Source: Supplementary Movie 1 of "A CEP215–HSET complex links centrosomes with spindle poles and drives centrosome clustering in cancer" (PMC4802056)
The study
The authors ask how centrosomes and mitotic spindle poles relate to each other in vertebrate cells, and what the centrosomal protein CEP215 and the minus end-directed microtubule motor HSET contribute. They make gene-targeted lines of the chicken B cell line DT40 and follow mitosis live.

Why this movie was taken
It is the wild-type reference for movies of the mutant lines. A living DT40 cell expresses GFP-EB3, a protein that binds growing microtubule ends, so the signal reports microtubules and the sites they grow from; DNA and cell outline are not labelled. Single panel, greyscale, spinning-disc confocal; z-steps of 1.5 µm; cells settled on concanavalin A-coated glass at 40 °C. One frame every 5 min, 7 frames; the red clock (h:min:s) runs from 00:00:00 to 00:30:00. No scale bar. A neighbouring cell may be partly in view.

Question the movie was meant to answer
In an unmodified cell, how is the GFP-EB3 signal arranged during mitosis, and how do its brightest sites and the spindle change in position and shape over time?

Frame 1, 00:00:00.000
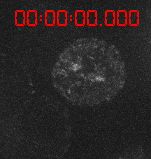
This DT40 cell is at or near the start of mitosis: its two centrosomes have already separated and act as distinct centres of microtubule growth, but no spindle is evident between them. GFP-EB3 binds the growing plus ends of microtubules, so it is brightest where many ends start out together. Here it marks two fuzzy foci in the cell interior, roughly a third of a cell diameter apart, with weaker specks out to the rounded cortex that are probably individual growing ends. The darker areas beside the foci probably hold the nucleus or condensing chromosomes, which exclude the signal. With DNA unlabelled, I cannot tell late prophase from early prometaphase.

In vertebrate cells, pericentriolar material holds γ-tubulin complexes that nucleate microtubules, and CEP215 helps recruit and activate them. Kinesin-5 pushes antiparallel microtubules apart, while dynein and minus end-directed motors such as HSET gather minus ends into poles. A spindle pole is therefore not simply a centrosome: motors can focus microtubules without one, so the two structures must be kept joined. This wild-type cell sets the standard for whether the brightest EB3 sites sit at the spindle tips and stay there while the spindle forms and works.

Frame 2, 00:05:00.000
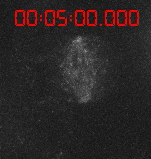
Within five minutes the cell has built a bipolar spindle, so nuclear envelope breakdown has almost certainly occurred and its microtubules can now reach the chromosomes. GFP-EB3 fills a broad, tapering body where two separate foci stood. The signal concentrates at both tips, one compact and the other more diffuse, as expected if the centrosomes sit at the poles. The specks along the body show microtubules growing throughout the spindle, not only at its ends, while much of the earlier cytoplasmic signal has gone, consistent with microtubules and EB3 being redeployed into the spindle.

The poles are now more than twice as far apart as the original foci, nearly spanning the former cell outline, and their axis has swung steeply. Kinesin-5 sliding probably drives the separation, and dynein pulling on astral microtubules may turn the spindle, although an initially tilted centrosome pair would exaggerate both changes. Without a DNA label, I cannot tell whether the chromosomes are aligned.

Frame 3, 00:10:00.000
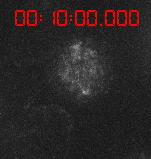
The spindle has stayed bipolar but become shorter and broader, so the cell is probably still in prometaphase or reaching metaphase. The poles are about a quarter closer together on almost the same axis, opposite to the separation expected in late anaphase. As kinetochores attach, inward forces probably come to balance kinesin-5's outward push and settle the spindle at a shorter length, but tilting out of the focal plane would also shorten the apparent spindle. HSET is a less obvious cause of the shortening than its minus-end motility suggests: in human RPE-1 cells, removing it makes spindles slightly shorter, so there it helps to keep the spindle long (PMC9393730).

GFP-EB3 still peaks at both ends, and the formerly diffuse pole is now a compact spot, consistent with tighter microtubule focusing around its centrosome or with better focus. The opposite pole remains bright but broader, with a weaker patch beside it. That patch could be a bundle of growing ends or a transient side focus; one frame cannot establish an extra pole.

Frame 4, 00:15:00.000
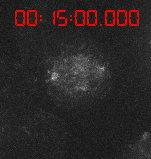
The spindle has swung by roughly a quarter turn while staying bipolar, so it is probably being reoriented as a unit around metaphase. Its centre barely moved, and GFP-EB3 still peaks in compact sites at the two tips, with weaker growth signal throughout the body. The bright sites therefore kept their place at the spindle ends during a large rotation, as expected if centrosomes are firmly joined to the poles.

Dynein at the cortex, pulling on astral microtubules, is a likely driver. The whole cell could also have rolled, since a neighbour shifted too. Five-minute sampling hides the path, so neither the direction of turning nor each pole's identity is certain.

The pole-to-pole distance is almost unchanged, giving no sign of anaphase elongation and making tilt a less likely explanation for the earlier shortening. A weak patch again lies off the axis, but elsewhere relative to the poles, and does not make a convincing third pole.

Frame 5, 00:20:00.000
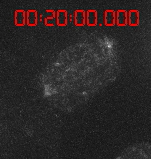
The cell has probably entered anaphase and is elongating its spindle (anaphase B). The GFP-EB3-rich poles are now about 60% farther apart than five minutes ago, beyond even their early peak, and lie near opposite ends of an elongated cell. In other vertebrate cells, antiparallel midzone microtubules slide apart while cortical dynein pulls on the asters. A spindle that had been tilted could exaggerate the increase, and without a DNA label chromatid separation is unconfirmed.

The signal between the poles has spread through the cell and dimmed by about half, so the compact spindle body seems to be opening out, while both poles remain the broadest sites of microtubule growth. EB3 thus stays concentrated at the spindle ends as they move outward and the axis turns by roughly 30 degrees. Two small bright foci near opposite flanks are probably clusters of growing ends. Both lie only about a third of the way from one pole to the other, so they do not mark the midpoint where a furrow would be expected. They are much smaller than the poles, and no furrow is visible yet.

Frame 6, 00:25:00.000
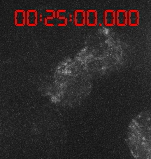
The cell has begun cytokinesis: it is waisted midway between the poles, more deeply on one side, and is there about 40% narrower than its middle was five minutes ago. This strongly supports the earlier reading of anaphase. In animal cells, midzone and astral microtubules direct RhoA to the equator, where an actomyosin ring contracts. Neither is labelled, so here the narrowing itself is the evidence.

The poles are only about 10% farther apart, so most of the elongation came in the previous interval. GFP-EB3 still marks both far ends, but the poles no longer dominate. Bright patches flank the waist along one side and a band of growth signal extends from one pole, consistent with microtubules regrowing in the daughters or bundling in the midzone as mitotic nucleation at centrosomes declines. Focus may contribute to the unevenness. Dim regions within each half could be separated chromatin, though this is unconfirmed.

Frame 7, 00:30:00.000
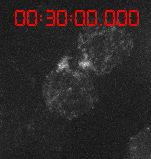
The cell has almost finished dividing: it is now two rounded daughters, still close together or touching, so the furrow has nearly or fully closed, though abscission cannot be judged. The spindle has been dismantled, and GFP-EB3 shows fine specks and lines throughout each daughter, consistent with a rebuilt interphase microtubule array.

The main growth sites have changed place. Each daughter has one strong focus beside the division site, the two only about a quarter as far apart as the poles were, and these are the brightest growth sites of the whole division, well above any mitotic pole. One daughter has clearly lost its bright far pole; the other's outer rim lies partly under the clock, so its loss is less certain.

Such strong, compact foci suggest active centrosomes. In other animal cells centrosomes or single centrioles can move toward the intercellular bridge (PMC8933627), but in three mammalian epithelial lines centrioles from both daughters did so in only 0 of 12, 1 of 11 and 3 of 16 divisions (PMC2893098). A full move from pole to division site would also cover about half the original cell's diameter in five minutes. The patches flanking the waist coexisted with the polar signals and may be the forerunners, so local bundles, midzone remnants or one centriole of a separated pair remain possible. Without a centriole marker I cannot choose between them.

EB3 thus peaked at the spindle tips through elongation, shared its peak with the waist as the cell pinched, and then concentrated beside the division site.

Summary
The spindle is a bipolar machine: centrosomes nucleate microtubules, motors slide and gather them, and cortical forces position the whole. GFP-EB3 reports only where microtubules are growing.

At 0 min this DT40 cell had two separated growth centres, and specks of growth reached the cortex. By 5 min it had built a bipolar spindle, with growth concentrated at both tips and spread through the body. The spindle shortened by 10 min, then turned by about a quarter turn by 15 min at nearly constant length, probably around metaphase. By 20 min the poles were about 60% farther apart and the signal between them had halved, probably anaphase B driven by midzone sliding and cortical pulling. A waist at 25 min showed cytokinesis under way. By 30 min two rounded daughters had fine growth throughout and a focus each beside the division site, brighter than any earlier pole.

Kinesin-5, dynein and HSET are explanations from other work; none was visible here.

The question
The movie answers this partly, and most clearly for overall arrangement. In this cell, GFP-EB3 has two principal peaks, at opposite spindle tips, with weaker signal through the body (5–15 min). Those peaks stay at the ends as the spindle shortens, rotates and elongates (10, 15 and 20 min). They persist at 25 min but share prominence with patches near the waist; by 30 min the main foci lie beside the division site.

This supports close coupling of growth centres to poles. In the study's movies of CEP215-mutant and HSET-knockout cells, by contrast, bright foci can stand clearly away from the spindle body. It does not prove centrosome attachment: no centriole or pole marker is present, focal depth matters, and five-minute gaps hide brief detachments. One cell cannot establish normal variation, and this movie alone does not test CEP215 or HSET.

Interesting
First, the main growth foci shift from the far poles to the division site between 25 and 30 min and become brighter than any mitotic pole. That strength suggests centrosomes, but a full move would cross about half the original cell's diameter in five minutes in both daughters, and movement to the bridge from both daughters was uncommon in mammalian epithelial lines (PMC2893098). The waist patches at 25 min have similar spacing and position to the later foci, so local bundles, midzone remnants or single separated centrioles are serious alternatives. The change is clear, its cause uncertain. Imaging a centriole marker with EB3 every 10–20 s, with and without dynein inhibition, would test this.

Second, the spindle turns about a quarter turn from 10 to 15 min without lengthening. Active orientation before anaphase is plausible, but whole-cell rolling is not excluded; confidence is moderate. Membrane and DNA labels in fast 3D, plus disrupted cortical dynein anchoring, would separate them.

Third, the waist at 25 min is deeper on one side, while the bright patches lie along the other. Microtubules might bias furrowing, or adhesion and viewing angle might mimic it; confidence is low. Myosin II and membrane labels in many cells would tell.

